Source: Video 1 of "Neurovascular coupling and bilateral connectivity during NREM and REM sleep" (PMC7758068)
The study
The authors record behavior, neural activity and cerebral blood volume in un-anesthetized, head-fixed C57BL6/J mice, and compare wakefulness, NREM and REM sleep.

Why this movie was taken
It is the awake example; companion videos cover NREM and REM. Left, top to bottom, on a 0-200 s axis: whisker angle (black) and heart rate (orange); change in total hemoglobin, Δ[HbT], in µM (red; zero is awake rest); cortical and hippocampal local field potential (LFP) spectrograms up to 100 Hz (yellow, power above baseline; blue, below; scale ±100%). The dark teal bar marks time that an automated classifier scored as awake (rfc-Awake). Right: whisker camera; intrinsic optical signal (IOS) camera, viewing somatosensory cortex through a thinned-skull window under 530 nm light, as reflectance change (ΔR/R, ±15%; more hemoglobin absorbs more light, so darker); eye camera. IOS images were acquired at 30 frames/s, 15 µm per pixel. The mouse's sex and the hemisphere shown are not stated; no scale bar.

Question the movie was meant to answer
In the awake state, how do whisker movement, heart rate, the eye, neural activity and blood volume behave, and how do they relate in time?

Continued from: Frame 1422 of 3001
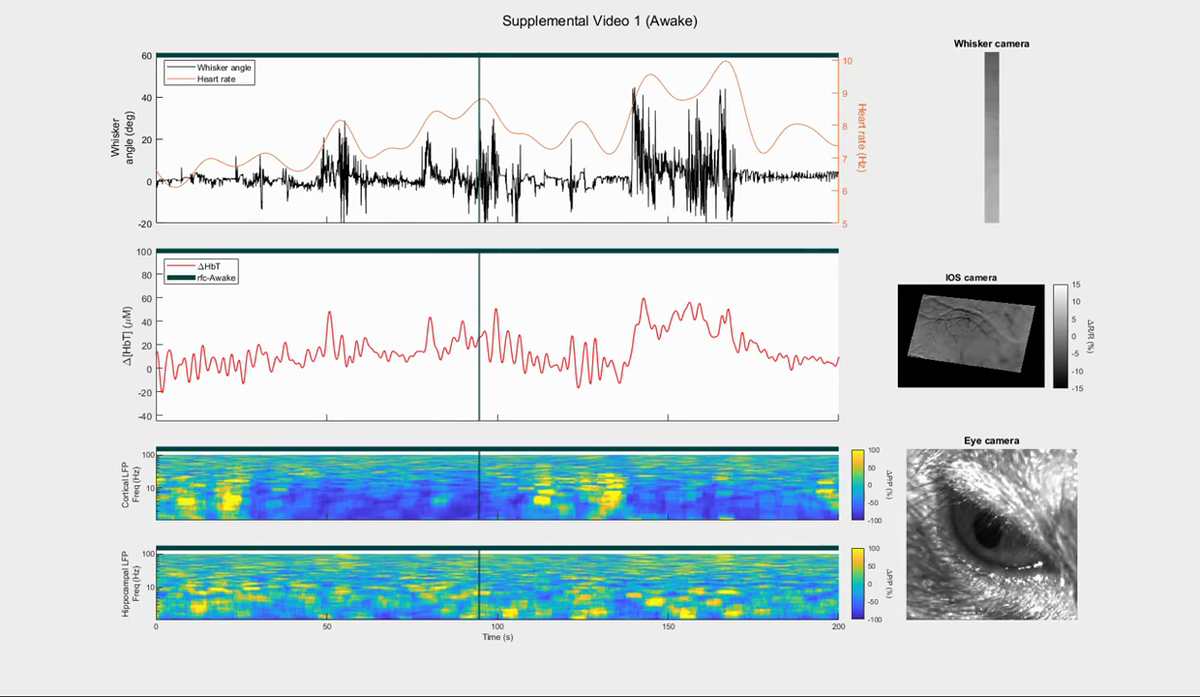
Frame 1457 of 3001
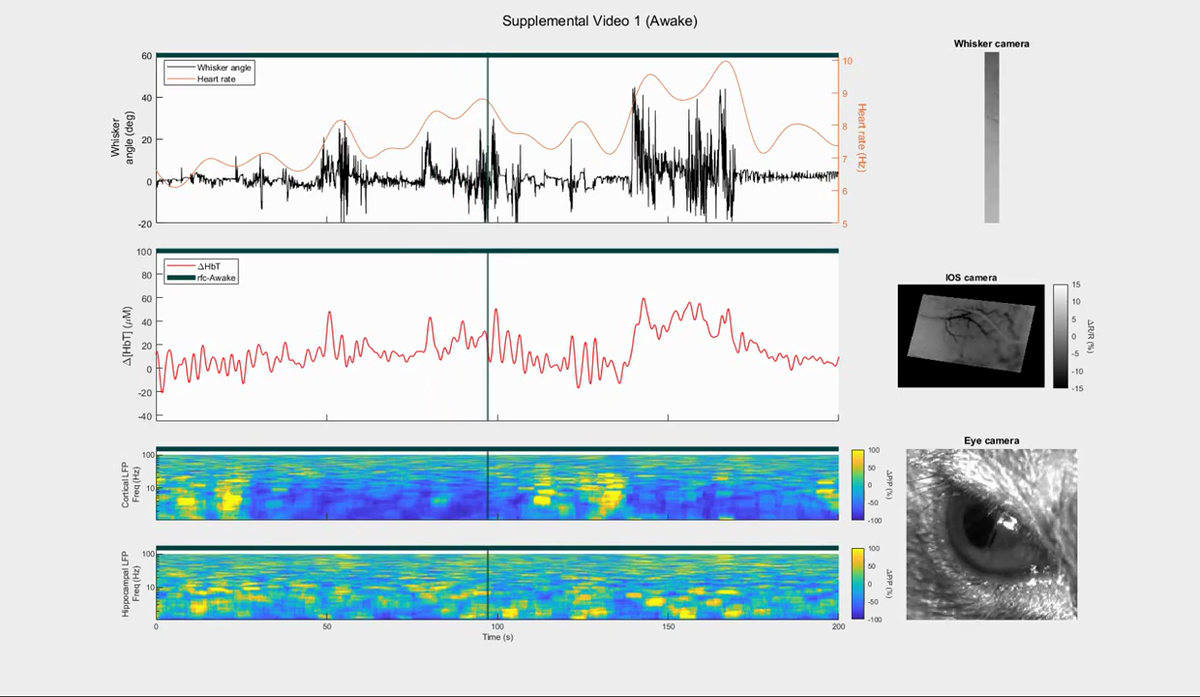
The mouse moves into a more alert, active state, and its probable arterioles fill strongly as heavy whisking begins. Between about 95 and 97 s the tree first pales slightly, then turns strongly dark by 96 s, while Δ[HbT] reaches the low 30s and starts to fall. The lids open progressively wider and the pupil enlarges, while heart rate levels off near 8.8 Hz and low-frequency cortical power stays suppressed. Sympathetic outflow could widen both lids and pupil, although the eye's shift also changes their apparent size.

By 97 s the two ends of the window part ways. In the cortex that the Δ[HbT] trace follows, arteriolar branches and the tissue between them lighten together; toward the trunk of the broad vein, both stay dark. Surface arterioles and the tissue around them therefore change as one, while neighbouring patches of cortex differ, perhaps because whisker and body regions receive different drive.

The broad probable vein's light edge switches flanks near 96 s, as whisking grows, which points to brain displacement. Averaged across its width, the vein fills along with the tissue.

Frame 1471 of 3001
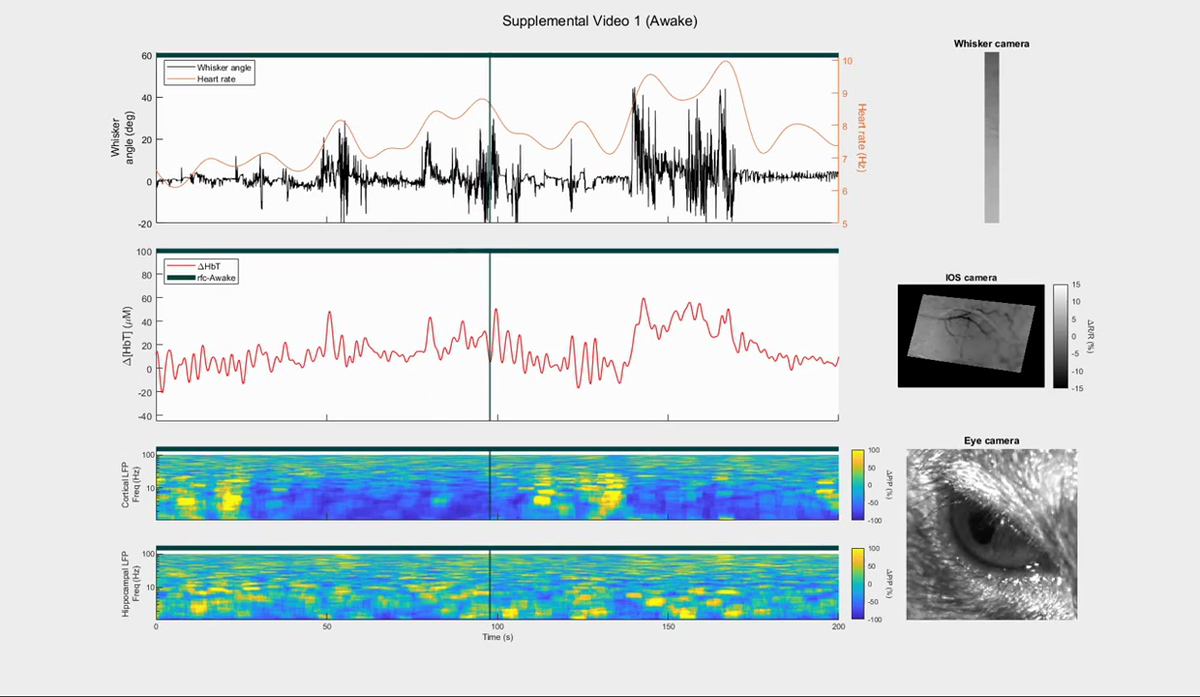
One part of the cortex loses its extra blood quickly while the neighbouring part keeps more of it. Between about 97 and 98 s, Δ[HbT] falls from about 20 to 7 µM, a fall that began during heavy whisking and continues through a brief lull. In the cortex that the trace follows, arteriolar branches and the tissue between them lighten together within about a second. Toward the broad vein, arterioles and tissue also pale together but remain darker. The loss is therefore uneven across the cortex rather than confined to small vessels and veins. In other mice, body movement moves the brain and changes intracranial pressure (PMC11931294), but a general squeeze should act everywhere. Returning arteriolar tone in one territory is probably the better explanation, although both could contribute, and body movement is not shown here.

The upper lid lowers and the eye opening narrows in about half a second, a partial squint that probably belongs to the facial movement. It partly hides the pupil, so pupil size is uncertain. Heart rate stays near 8.7 Hz and low-frequency cortical power remains suppressed, arguing against falling arousal.

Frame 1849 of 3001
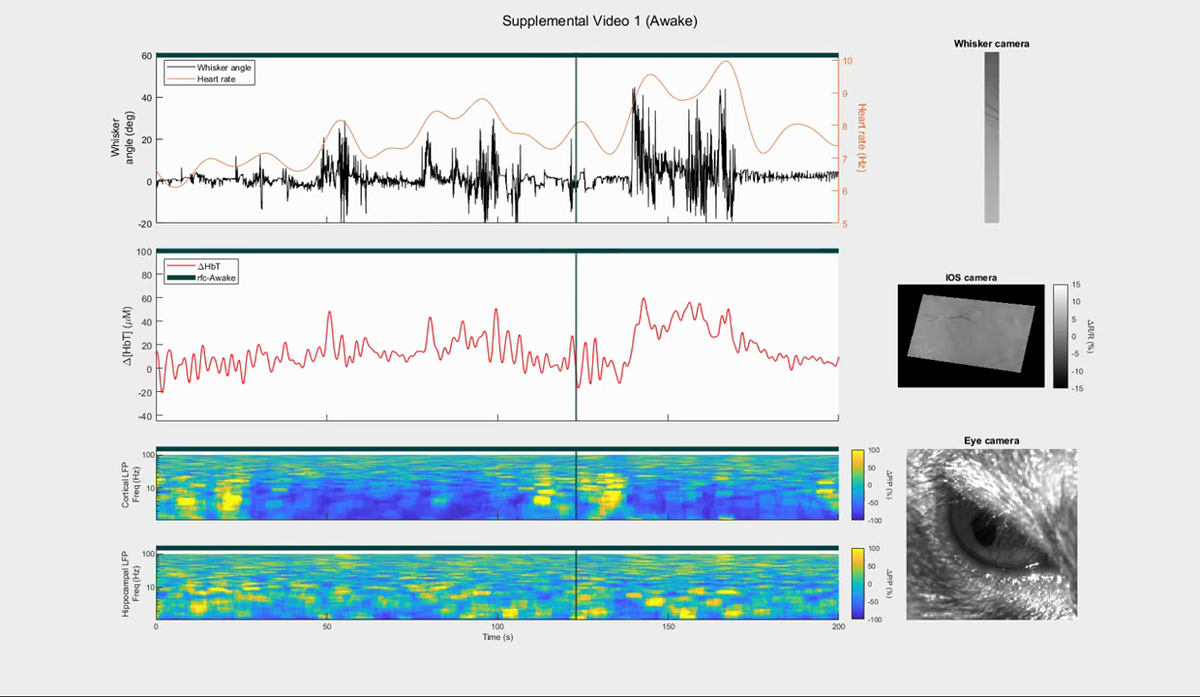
The mouse calms after its bout, and its cortex drifts toward synchrony before a small re-arousal near 122 s. Whisking ends apart from twitches after about 106 s, heart rate falls from about 8.7 to just above 7 Hz by 115 s, and the pupil narrows from its width at 106 s. Low-frequency cortical power strengthens around 110-116 s. Weakening neuromodulatory drive is a probable cause, although the mouse is still scored awake.

Blood volume outlasts the heavy whisking: after a rebound near 50 µM at 99-100 s, the probable arterioles fade, darken strongly at 106-107 s with the parenchyma, mainly toward the broad vein, then fade until the window is nearly uniform by 119 s. The broad probable vein is slightly darker than the tissue from about 102 to 110 s, including the 106-107 s filling, so it probably retains extra hemoglobin after the surge.

A whisker burst near 121.5 s comes with a quick filling of arterioles and tissue to the mid-20s of Δ[HbT] by 122 s, heart rate just above 8 Hz and a briefly wider pupil. Both then empty together, with Δ[HbT] already below baseline and falling steeply. Rebounding arteriolar tone is a probable cause.

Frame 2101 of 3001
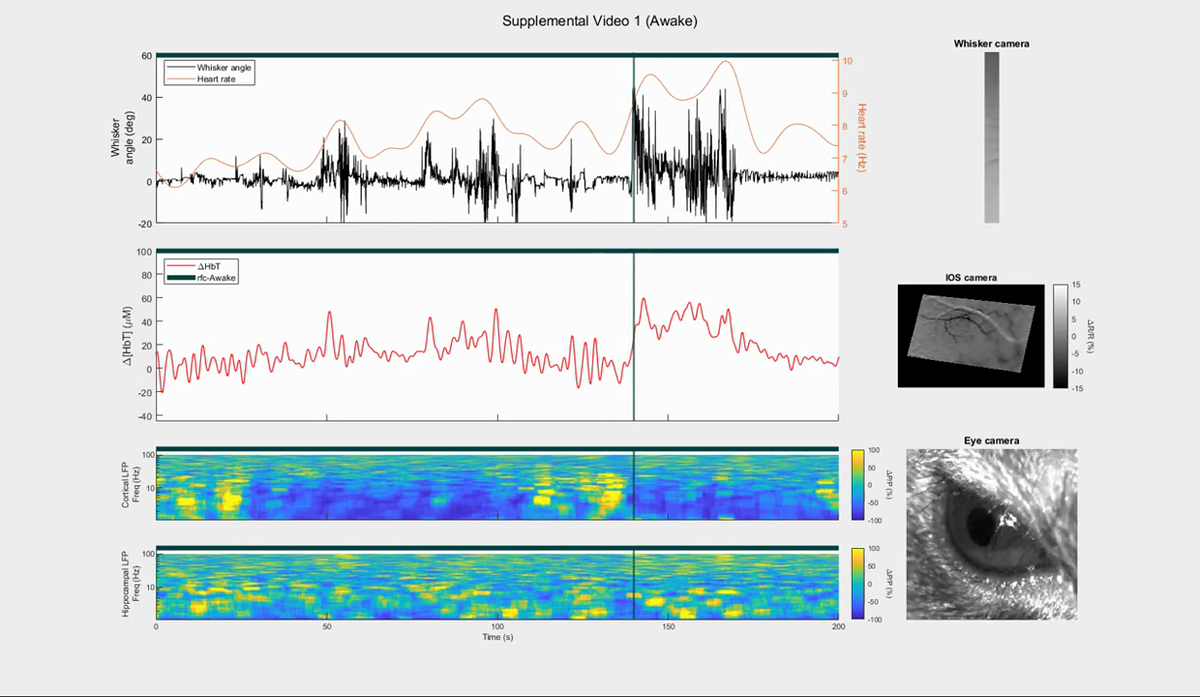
The mouse lapses into deeper quiet, then arouses abruptly at 139-140 s, and its cortex begins its largest blood surge. After small movements end near 128 s, the whiskers stay mostly still, the pupil narrows and low-frequency cortical power exceeds baseline until about 136 s, although the mouse is still scored awake. Δ[HbT] first swings between about −16 and the low 20s. The probable arterioles, dark at 129 s, are light by 130 s and light again at 136 s, as Δ[HbT] reaches −12 µM.

They partly refill by 137-138 s, before whisking, and then darken strongly together with the tissue as Δ[HbT] climbs to about 26 µM at 140 s. Whisking erupts near 139 s, and lids and pupil widen. Together these fit a broad neuromodulatory and autonomic burst, with local sensory-motor drive probably adding to dilation. Heart rate rises from about 133 s and synchrony fades from about 136 s, seemingly before whisking, but averaging of these traces could exaggerate the lead.

The trunk of the broad probable vein lightens briefly near 139.2 s, before strong filling, as at 79 s. One flank then looks light and the other dark as the brain shifts.

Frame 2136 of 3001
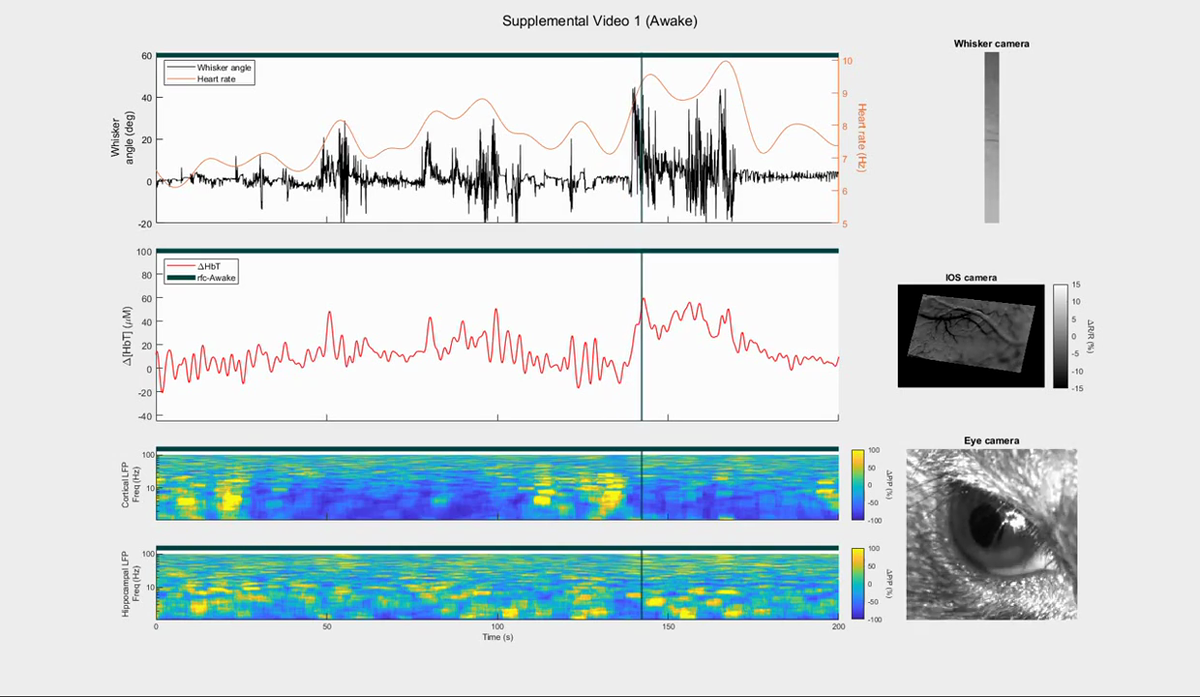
The mouse sustains its arousal burst, and blood fills its probable surface arterioles and the cortical tissue together. Δ[HbT] climbs steeply to nearly 60 µM by about 142.5 s. Toward the broad vein, arterioles and tissue reach most of their darkening by 141 s; the cortex that the trace follows keeps filling until about 143 s. Within each part, the tree and the tissue between its branches darken at the same pace, so filling of capillaries and small vessels does not visibly lag arteriolar dilation at this frame rate. Vigorous whisking accompanies this filling, so movement does not by itself empty the tissue.

The broad probable vein keeps one light flank and one dark flank, matching an offset in fine texture elsewhere, so brain displacement explains much of its contrast. Averaged across its width, it darkens with the tissue.

Heart rate nears 9.5 Hz, the pupil enlarges further, and cortical low-frequency power stays suppressed, consistent with strong neuromodulatory and sympathetic drive. From about 142 s, pale tissue appears along the lower eye margin, probably exposed by lid retraction or eye rotation. The largest whisker swings came earlier, near 139-141 s, so blood volume peaks after them here, unlike the 51 s surge.

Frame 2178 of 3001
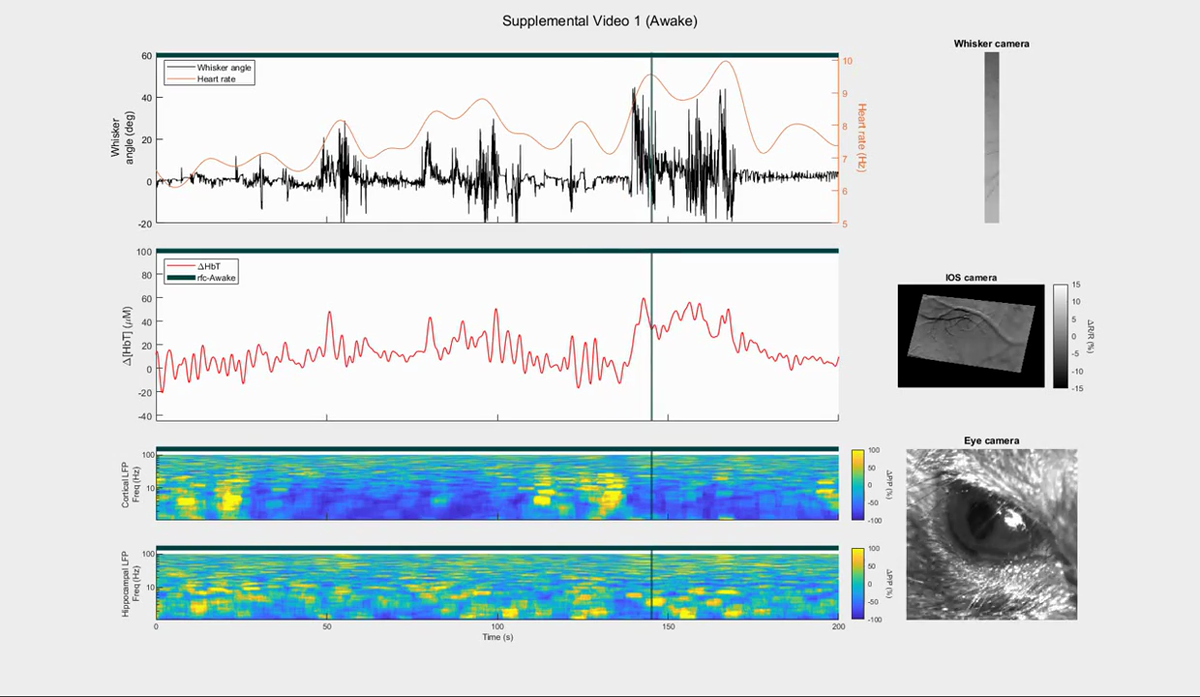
The cortical tissue gives back about half of its largest blood surge while the mouse stays highly aroused. Δ[HbT] peaks near 60 µM at about 143 s, then falls to the mid-30s by 145 s. Arterioles and tissue pale together, first toward the broad vein by about 143.6 s and about a second later in the cortex that the trace follows. The darkest arterioles sit at the display's limit, so they only seem to stay full while the tissue lightens. The vein-side cortex empties first here, whereas it kept its blood longer at 98 s, so neither part always leads. Whisker swings are somewhat smaller than in the opening burst, so fading sensory-motor drive could contribute, as could noradrenergic constriction or movement-related compression.

Heart rate reaches about 9.5 Hz, cortical low-frequency power stays suppressed and the pupil remains large, so arousal has not collapsed. By 145 s the lids narrow in a partial squint.

The light edge of the broad probable vein fades at 143.6 s and returns within half a second. Fine texture far from the vein changes in the same way, so this is brain displacement rather than venous blood flowing in or out.

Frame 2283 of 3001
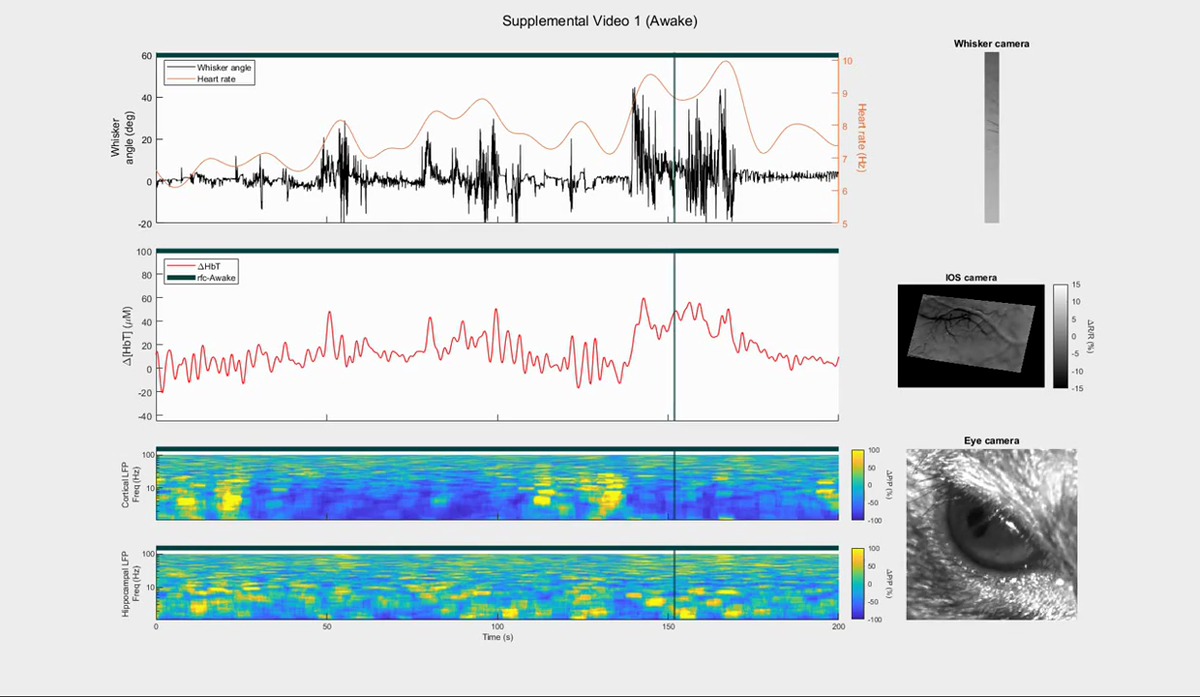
The cortex refills with blood while the mouse's movement and heart rate ease, so arterioles can dilate without a matching rise in either. Heart rate falls from about 9.5 to 8.8 Hz, and after some strong swings until about 147 s the whiskers move only modestly. Δ[HbT] first dips to about 26 µM near 147 s, then climbs to the high 40s by 152 s. The probable arterioles pale around 147 s, then darken strongly with the parenchyma by 151-152 s. Relaxing arteriolar muscle is the likely cause; continued local neural activity, easing noradrenergic constriction or rhythmic tone could drive it. Refilling during modest whisking weakens my suggestion that fading sensory-motor drive caused the preceding fall.

Cortical low-frequency power stays suppressed, so neurons remain desynchronized. The lids reopen by about 146 s, ending the squint, but eye rotation and the upper lid make pupil size uncertain. The broad probable vein still has one light and one dark flank that flicker with brain displacement; its average follows the tissue.

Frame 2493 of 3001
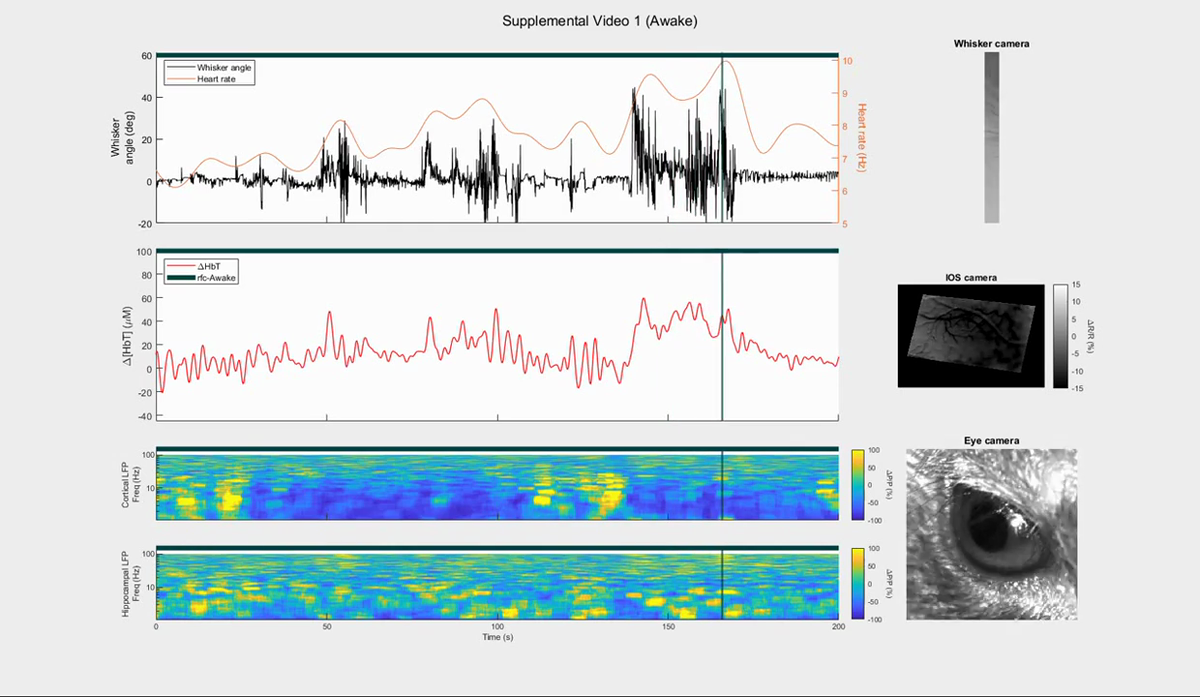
The mouse reaches the peak of its arousal while its cortex holds, loses and rapidly regains extra blood. Δ[HbT] moves between about 41 and 55 µM until about 160 s, then falls to the high 20s by 162-164 s. The two parts of the window briefly move in opposite directions: from about 160 to 161.5 s the cortex that the trace follows loses blood, while arterioles and tissue toward the broad vein darken further. That second part then pales by 163-164 s. Within each part the tree and tissue change together, so arteriolar tone probably differs between neighbouring territories.

By 166 s the tree is strongly dark again, other surface branches and the tissue darken too, most of all toward the broad vein, and Δ[HbT] returns to the mid-40s. Whisking surges, the lids open wider, the pupil is large and heart rate nears 10 Hz, consistent with renewed sensory-motor and autonomic drive that probably helps relax the arterioles. Heart rate was already climbing as blood volume fell, so cardiac drive alone does not set cortical filling. Low-frequency cortical power remains mostly suppressed throughout, so a return to synchrony does not explain the loss.

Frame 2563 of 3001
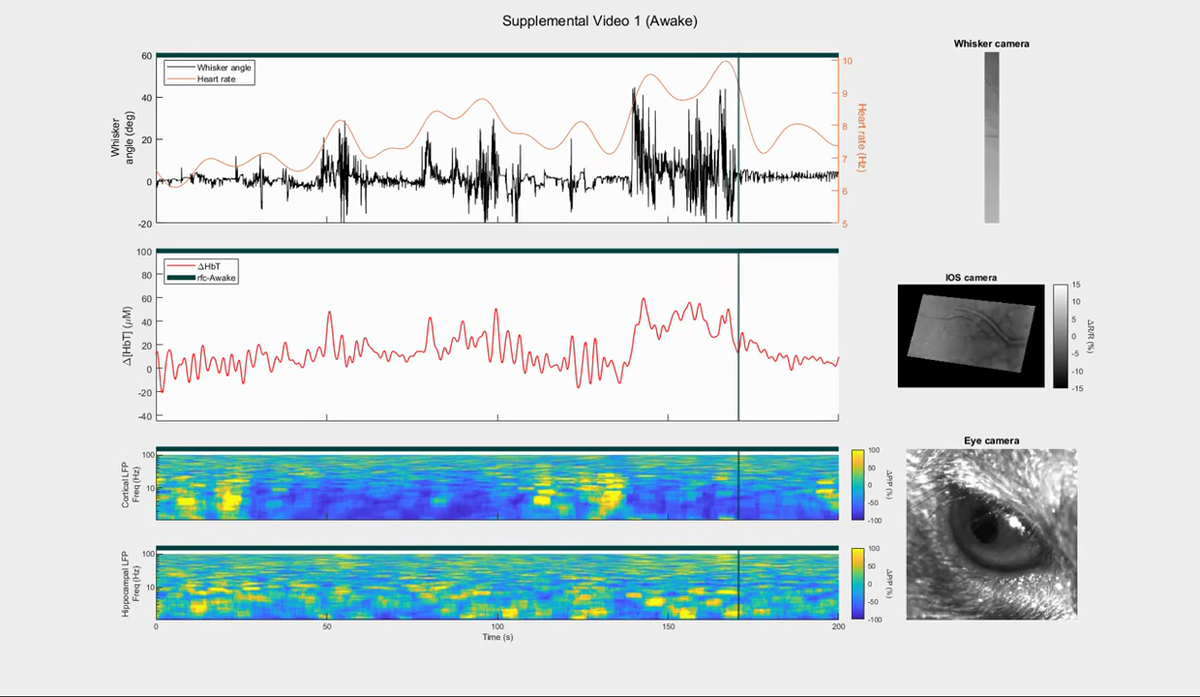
The mouse's arousal burst ends, and its cortex loses much of the extra blood within about three seconds. Δ[HbT] dips briefly near 167 s, peaks around 50 µM by 168 s, then drops to about 14 µM as whisking dies away by 170 s. The cortex that the trace follows empties first: there, arterioles and tissue both lighten between 168 and 170 s. Toward the broad vein, both stay dark until about 170 s and fade between 170 and 171 s, roughly a second and a half later. Because this second fading comes after whisking stops, movement-related compression alone is a poor explanation; returning arteriolar tone as sensory-motor drive ends, at different times in neighbouring territories, is more likely.

Heart rate passes its 10 Hz peak and falls to about 9 Hz, and the pupil narrows clearly by 171 s, consistent with declining autonomic and neuromodulatory drive. Low-frequency cortical power nevertheless remains suppressed, so the cortex stays desynchronized as movement stops and blood drains. The broad probable vein remains darker than the tissue across both flanks as brain displacement ceases, so it probably holds extra hemoglobin.

